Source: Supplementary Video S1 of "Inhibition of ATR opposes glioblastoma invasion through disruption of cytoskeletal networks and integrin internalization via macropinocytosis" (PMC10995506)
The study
The authors use patient-derived primary human glioblastoma cell lines, in culture and in mouse brain, to test whether the kinase ATR, best known for its role in the DNA damage response, has a part in cell movement and invasion.

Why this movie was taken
It is one of a pair (Videos 1 and 2) cited with a figure of migrating G7 glioblastoma cells filmed after 24 h in either the solvent DMSO (control) or an ATR inhibitor (VE822, 1 µM in the migration assays). The file has no descriptive caption and no label in the frames shown, so which treatment this is, and whether the line is G7, are not certain. Cells are plated sparsely; for adherent culture the lines are grown on Matrigel. Single panel, greyscale transmitted light that looks like phase contrast, with no fluorescent marker. The paper calls the long thin cell extensions neurites or tumour microtubes, and their tips growth-cone-like structures. About 95 frames; frame interval and scale are not given.

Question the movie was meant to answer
How do the cells and their extensions, including the tips, behave over time as the cells move under this treatment?

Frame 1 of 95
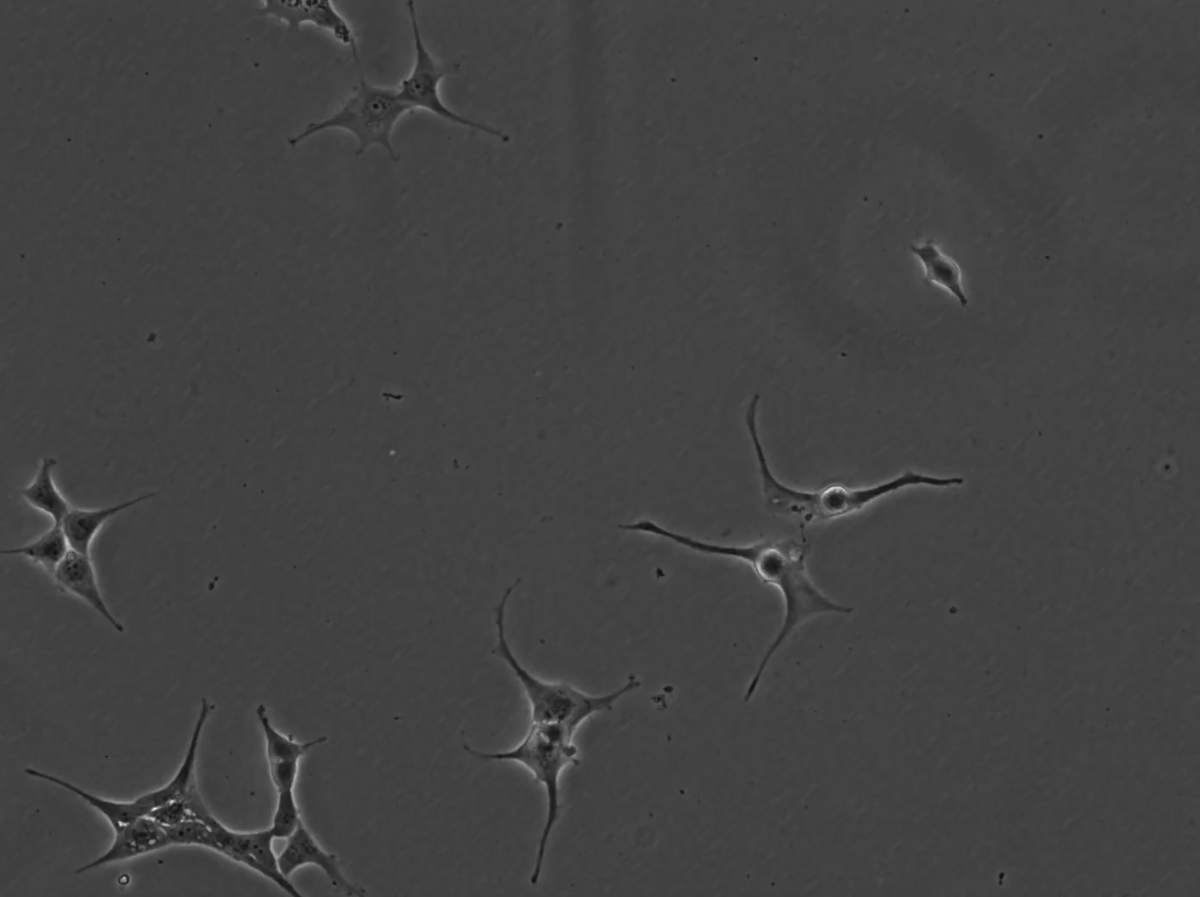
These are patient-derived glioblastoma cells, sparse enough that each can extend across open matrix. In migrating glioma cells generally, actin assembly drives the tip of an extension forward, microtubules support its shaft, and integrins grip the matrix. Actomyosin then pulls the body along and frees the rear, while membrane traffic recycles the adhesions. The experiment asks whether ATR kinase supports this cycle, but nothing here reveals whether these cells received inhibitor or solvent.

The cells are already attached and polarised, mostly as pairs or small groups touching at their bodies with extensions pointing outward; one short spindle cell sits alone. Many extensions are longer than the cell body, so adhesion and cytoskeletal support are holding them out. Most tips are narrow or slightly swollen, without broad lamellipodia, though a still cannot tell an advancing tip from a stalled or retracting one.

In the close-up, a thin beaded strand appears to link two neighbours, perhaps a retraction fibre or a remnant of division. Each has a round, dark, bright-rimmed body beside its flattened cytoplasm, possibly a thickened cell centre around the nucleus or a large vacuole. Bright granules in the large cluster are probably vesicles or vacuoles. Whether these structures move, fuse or persist should help identify them.

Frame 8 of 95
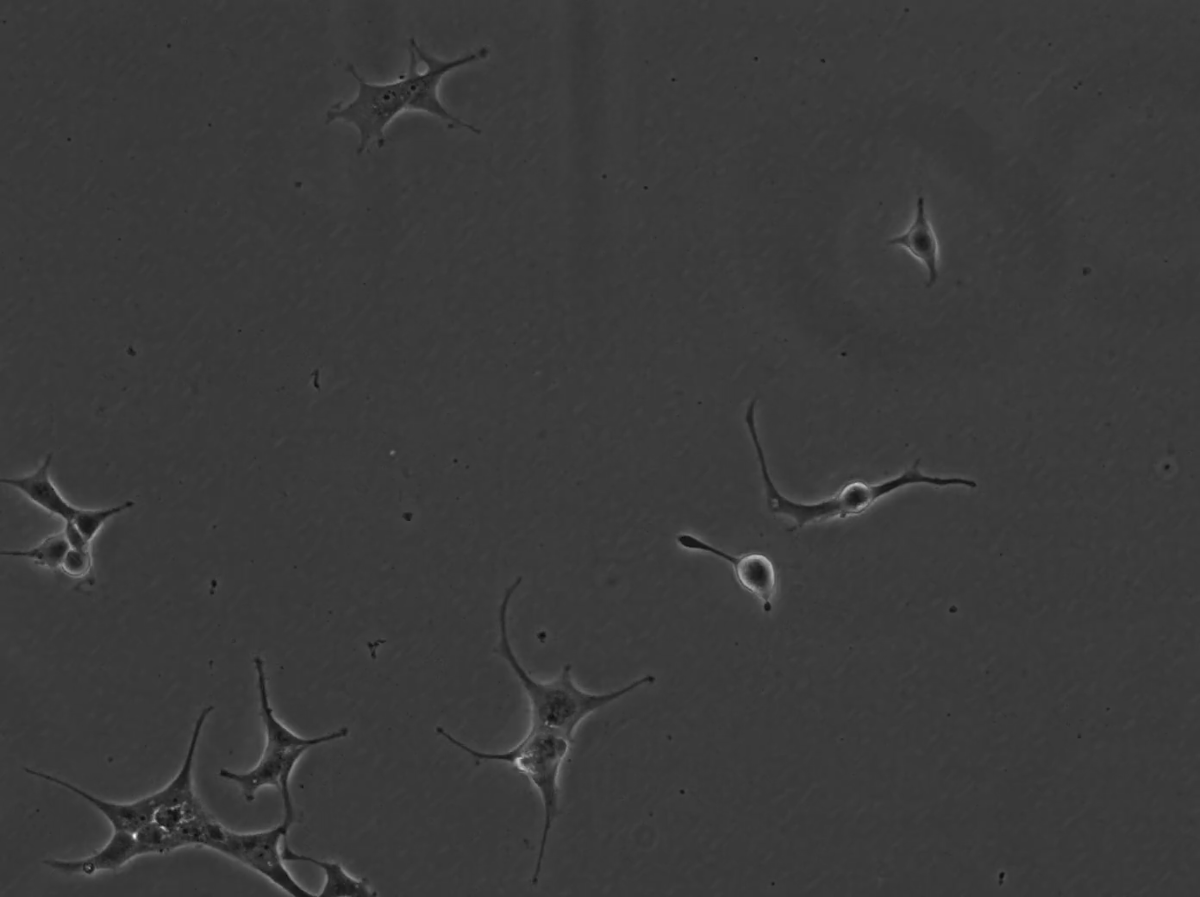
The cells are already dividing, and extensions are withdrawn abruptly when a cell rounds. In the left group of four flattened cells, one pulls in its long process and becomes a bright sphere by frame 4, then is two bodies by frame 6, so this is mitosis. By frame 7 one daughter has a process out again, on the line of the mother's withdrawn one. A groupmate rounds at frames 6–7 and is still undivided at 8.

One of the two linked neighbours seems to follow. It kept its shape until frame 6, then within two frames drew its rear extensions in to a short stub and rounded into a bright teardrop. Its remaining extension also shortened, ending in a swollen tip, while the body barely moved. Entry into mitosis is likely, though adhesion release with actomyosin contraction alone would look similar. The beaded strand to its partner disappeared as it pulled in, so the strand was not a lasting link.

The partner's thick, round body slid gradually along its extension while its rear tip stayed anchored. The earlier vacuole idea now looks unlikely: in both cells this structure behaves as the cell body, presumably containing the nucleus.

The solitary cell lengthened one process to frame 7, then began shortening it as a side branch and an opposite process grew. Tip assembly and retraction both operate, whichever treatment this is.

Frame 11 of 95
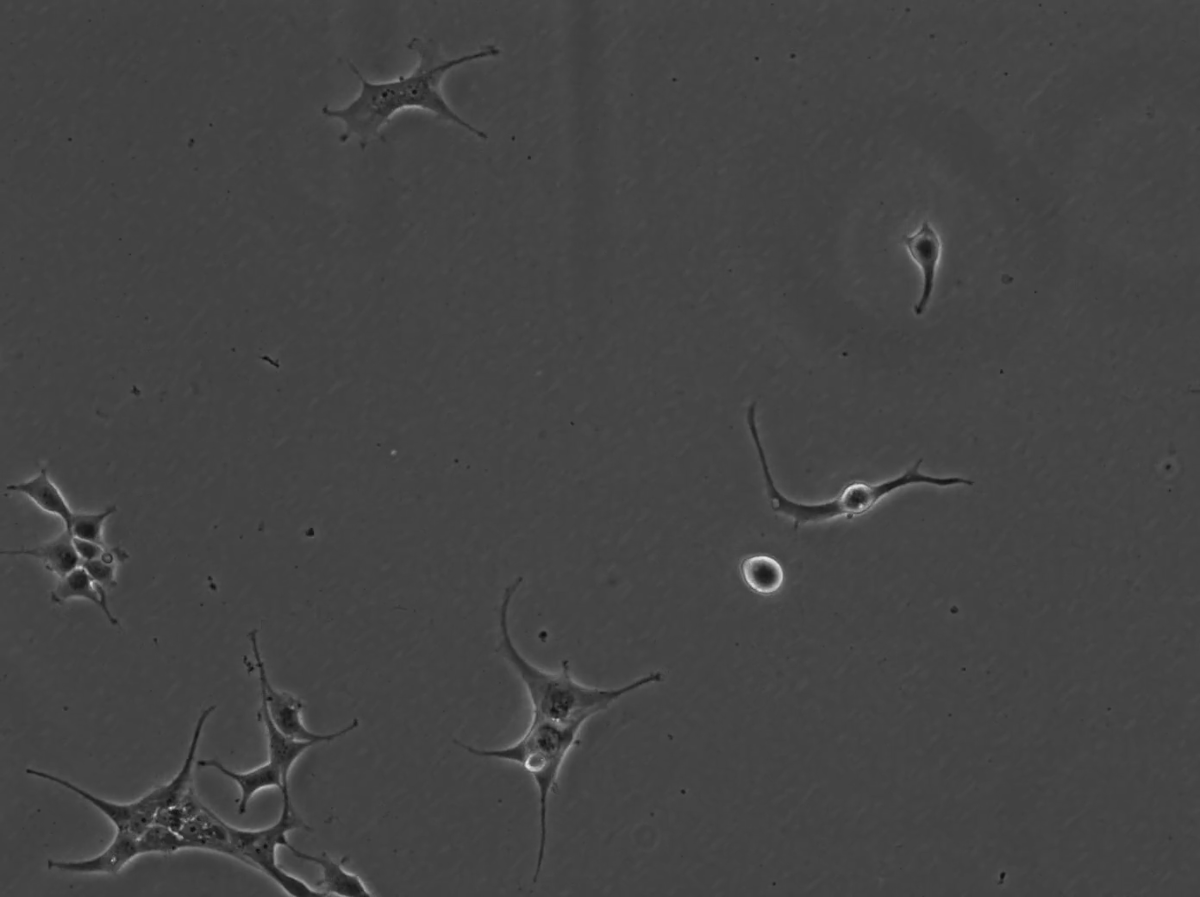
The rounding cell has finished dismantling its polarised shape. Its short tail disappeared first, then its remaining extension drew in over two frames, with the swollen tip absorbed as a knob, leaving a smooth sphere almost where it began. Staying in place, without blebs or fragments, makes mitotic rounding more likely than cell death, but no chromosome plate or cleavage is visible, so simple loss of adhesion remains possible. Its partner's body has stopped sliding, although both anchored extensions persist.

The solitary cell is reversing polarity: its longer process and side branch collapse to short points while the opposite process lengthens. Probably adhesion and actin assembly are now favoured at that end, with contraction at the other.

The left group completes its second division: the sphere becomes two bodies by frame 9, one keeping a process that points outward, and six flattened cells fill the place of the original four by frame 11. In the upper pair, a small hole at the base of a forked process closes, and the process widens into a thin, ragged sheet, so broad protrusions do form here.

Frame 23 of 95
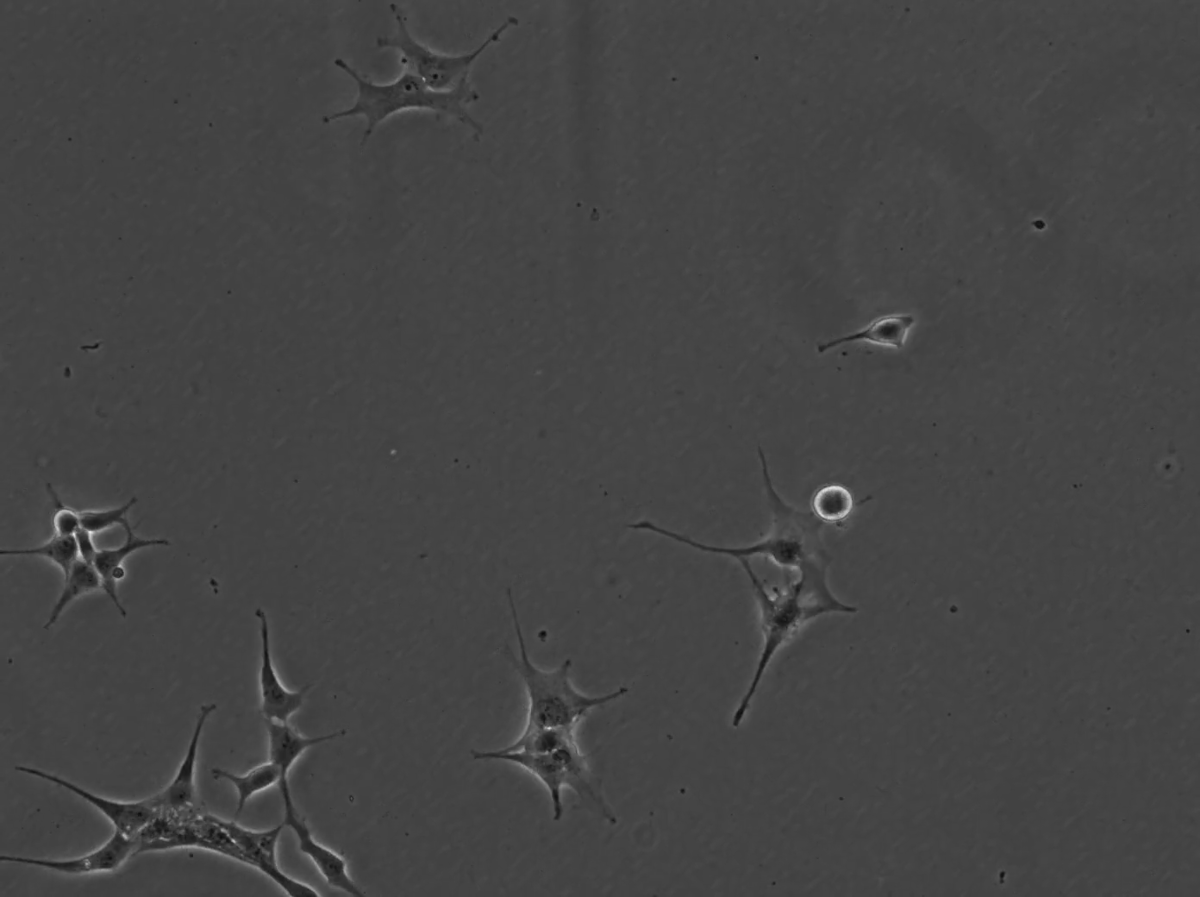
The rounded cell was in mitosis: by frame 13 it has split into two ruffled halves, and by frame 15 two daughters carry short processes, which settles the earlier question in favour of division over detachment. The daughters flatten and rebuild the mother's shape: by frame 23 two of their new tips lie almost exactly where hers ended in frame 1, and a third arm has followed her lower one. Daughters elsewhere respread along retraction fibres into the mother's footprint (PMC7614879), which would explain this; no fibre is labelled here.

The former partner holds its shape to frame 17, contracts into a spindle by 19 and is a sphere by 21, probably also entering mitosis. Such close timing would fit sister cells. One new daughter grows a process along the line that the partner's arm has just vacated.

In the central pair, the lower cell is a sphere by 18, lobed at 21 and holds two dark masses at 22, then two nuclei at 23: another division. In the left group a further cell rounds at 22. Mitoses are therefore frequent in this stretch, and division alone does not exclude the inhibitor.

The solitary cell's reversal becomes real travel, its body following the lengthened process as the old front stays short.

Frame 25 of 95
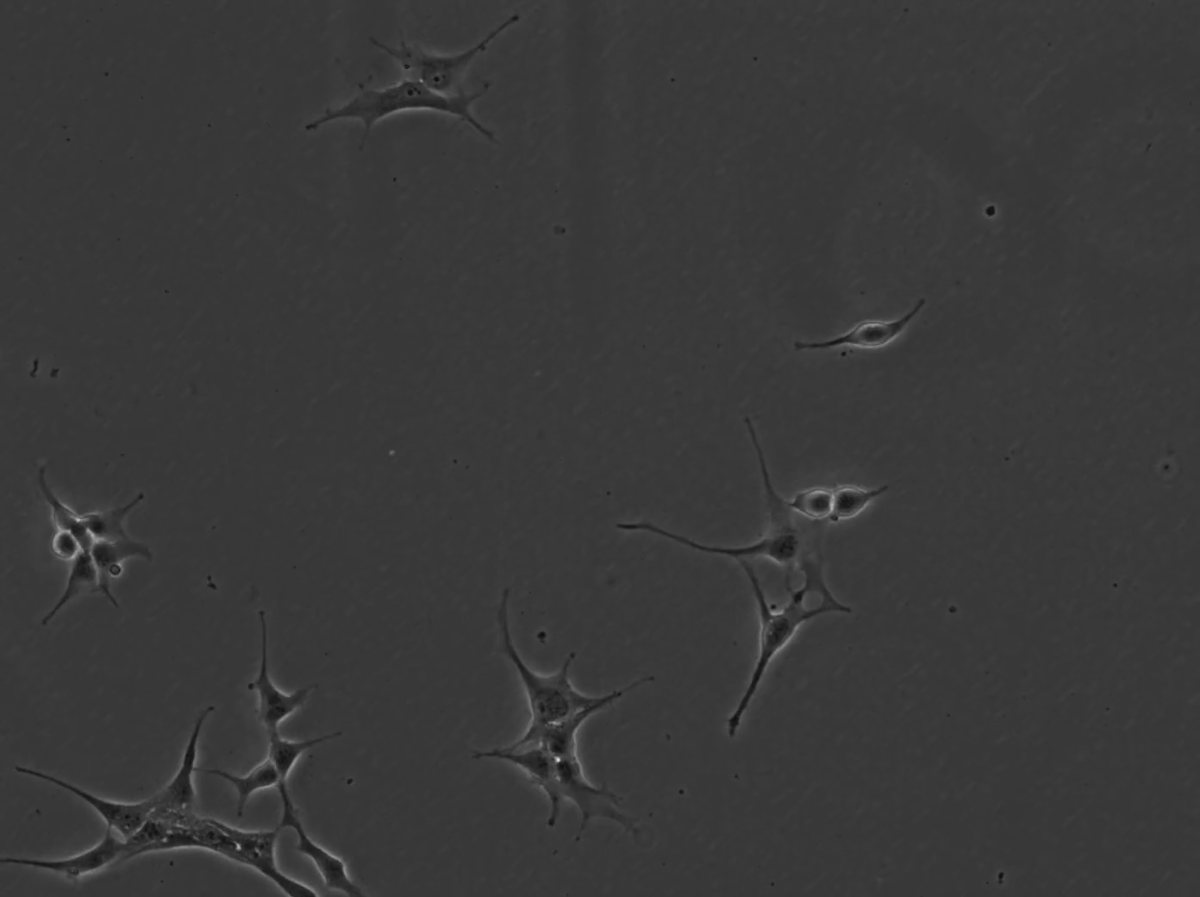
The former partner cell has now divided, confirming that its rounding was mitotic. The sphere elongates around a dark central mass, probably condensed chromosomes, by frame 24, and by frame 25 two daughters meet at a narrow furrow. Each already has a process pointing away from the other, matching the first division. A short fibre persisted beside the rounded mother, and one daughter's process now lies along it. In other cells, such retraction fibres help orient the spindle and guide respreading (PMC7614879), so adhesion memory may be at work here too.

In the central group, three nuclei now stand where two were and new processes fan outward, as the two daughters of the recent division respread. In the left group, the cell that rounded at 22 becomes ragged and bleb-covered at 24 and flattens by 25, as cells do around cytokinesis, although its daughters cannot yet be separated. Its neighbour withdraws a long outer process and rounds between frames 24 and 25.

The solitary cell's front advances and its body follows, while its other end draws out into a process: that tip is still anchored, and has lengthened slightly outward.

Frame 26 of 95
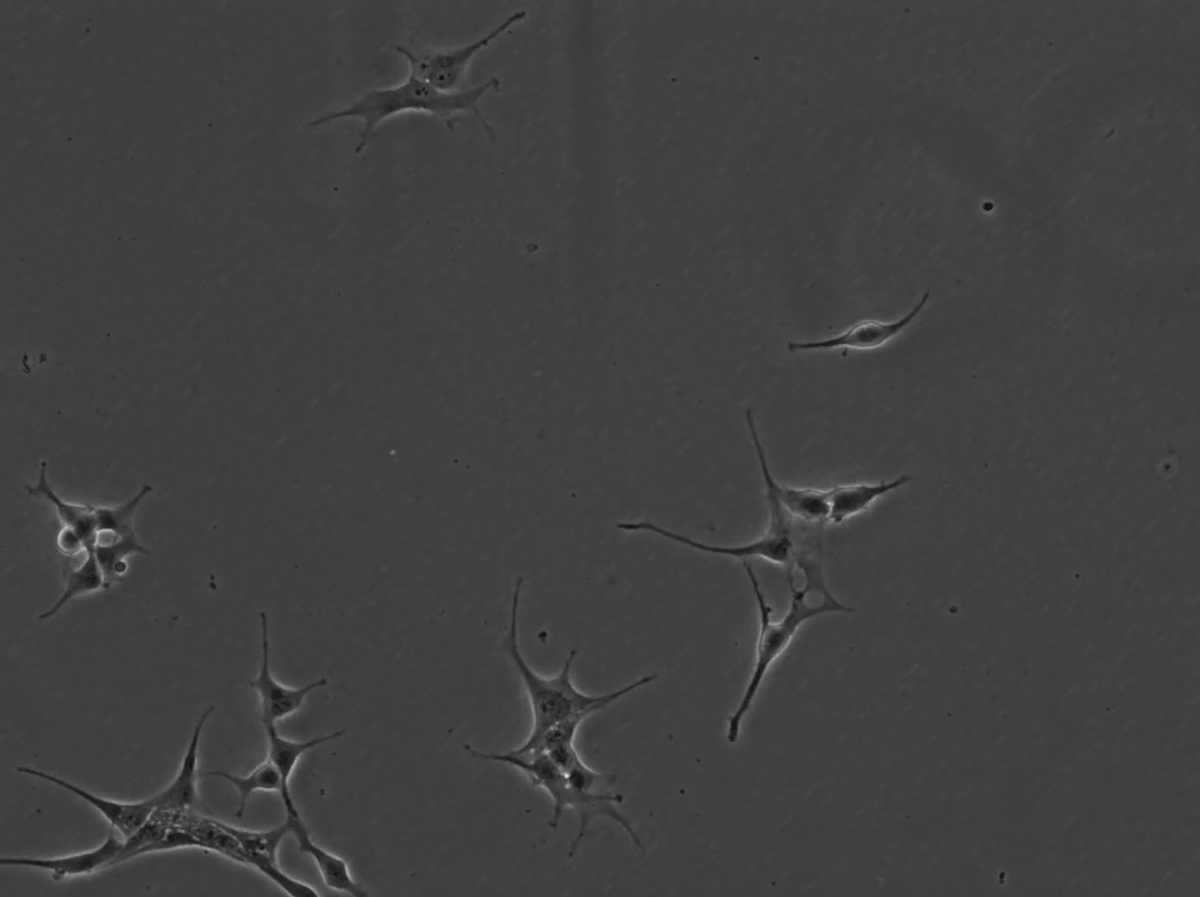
The new daughters have left mitosis and are rebuilding adhesion in a single frame interval. Both lose their tall, bright-rimmed shape and flatten, with a narrow bright boundary still marking where they meet; whether they have fully separated is not resolved. The outer daughter lengthens its tapered process away from its sister, whereas the inner daughter spreads against the neighbouring cell's extension. Loss of mitotic cortical tension and renewed integrin and actin assembly probably drive this, with the open side favouring a long extension. The same pattern followed the first division.

Older cells redistribute their protrusions more slowly. In the upper pair, one cell withdraws its thin ragged margin, and its partner narrows a process to a faint strand, probably a retraction fibre, while thickening another. The large cell in the central group lengthens its upper process. The solitary cell extends both tips slightly, so its two ends may be competing. The left group's round cell has not divided or respread.

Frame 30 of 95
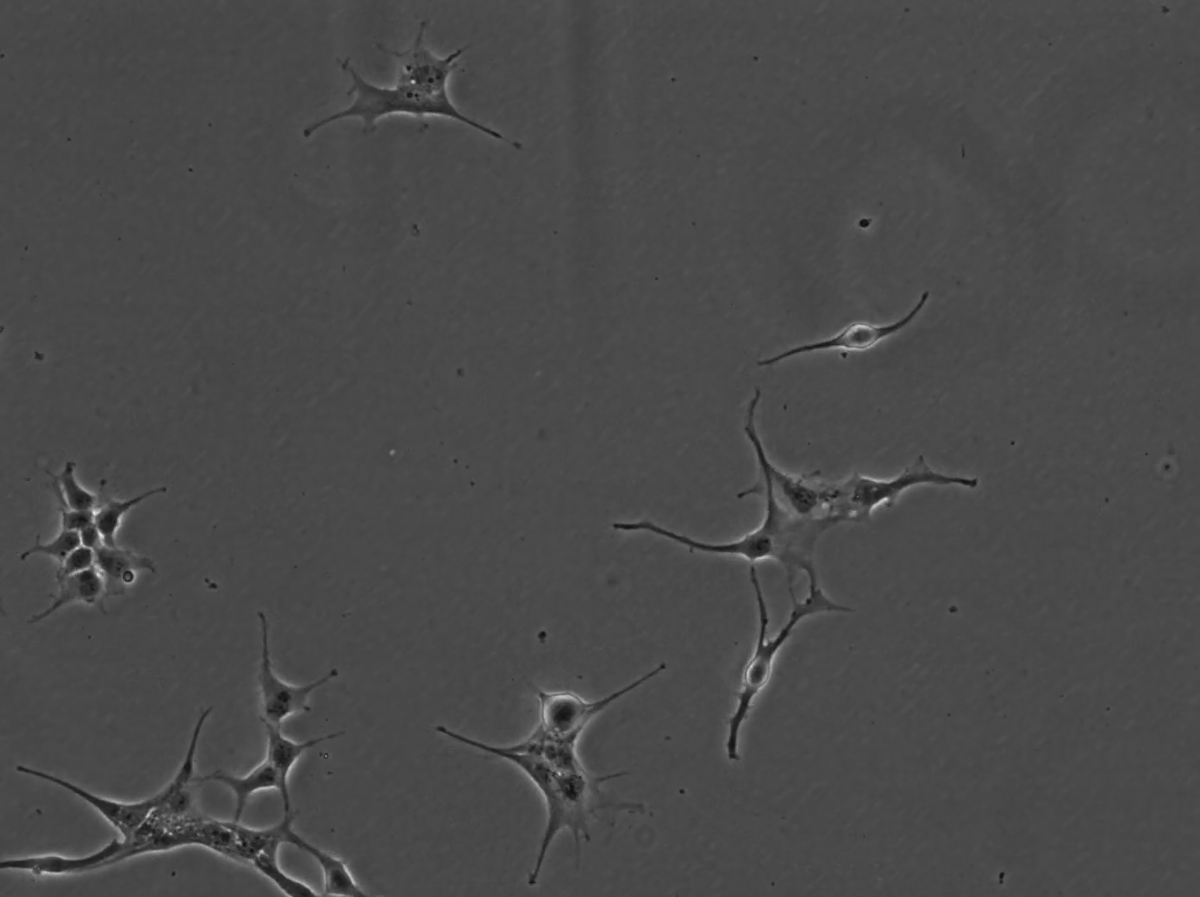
The large central cell has switched abruptly from spread to rounded: it keeps its upper extension through frame 29, then by frame 30 has pulled it in and become tall and bright-rimmed, while its long side process stays anchored. Mitotic rounding is likely, though contraction alone would look similar.

The newest daughters move apart, the outer one lengthening its process fastest early on, then sprouting small spikes; a thin, granular zone still joins them. In the left group, the round cell splits by frame 28 and its daughters flatten, so eight bodies now stand where four did at the start: every member has divided once.

Below the daughters, a cell's compact body slides down its leading extension while the tip creeps forward and the rear stays attached, so nuclear transport and tip advance are probably partly uncoupled. The solitary cell lengthens one process against a fixed opposite tip.

In the upper pair, one cell retracts its long process by frame 30. Its partner has a robust new process along the faint strand's line, so that strand was probably a growing or re-used track rather than just a retraction fibre.

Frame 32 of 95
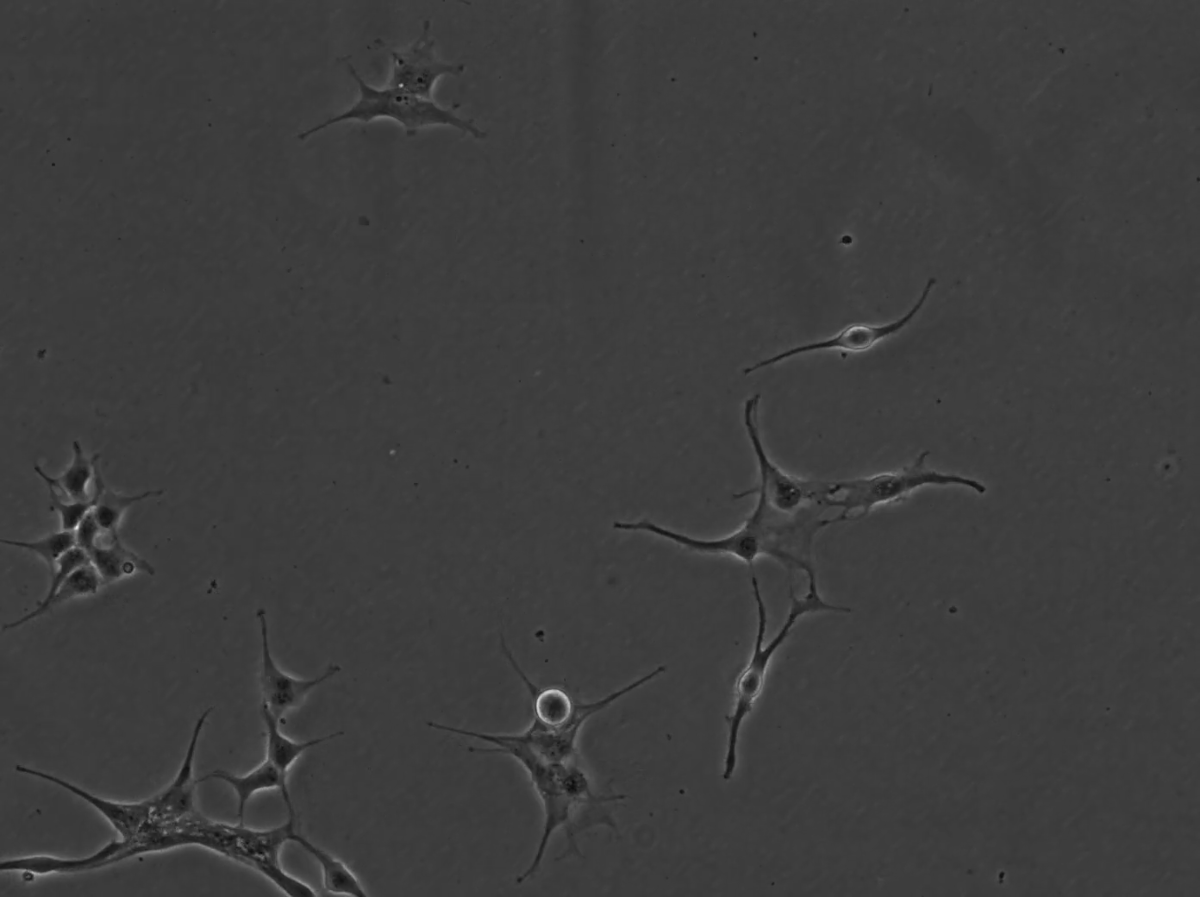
The large central cell now looks committed to division. It changes from an angular, partly spread body to a smooth, bright-rimmed sphere by frame 31 and stays so at 32, probably through cortical tension and adhesion release; no furrow is visible yet. The side process credited to it earlier runs under the sphere into flattened cytoplasm, so it may belong to a neighbour. A thin process lengthens past the sphere, perhaps from that neighbour too.

The newest daughters keep separating. The outer body shifts outward more than its tip, while the zone between them opens into strands and gaps, as if adhesive remnants are being stretched.

Migration modes differ between cells. In the lower cell, tip and body advance together. The solitary cell extends both ends around a stationary body, suggesting balanced traction without net travel. In the upper pair, the robust new process has already shortened, briefly leaving a fine terminal thread. The left group's cells extend processes into open matrix.

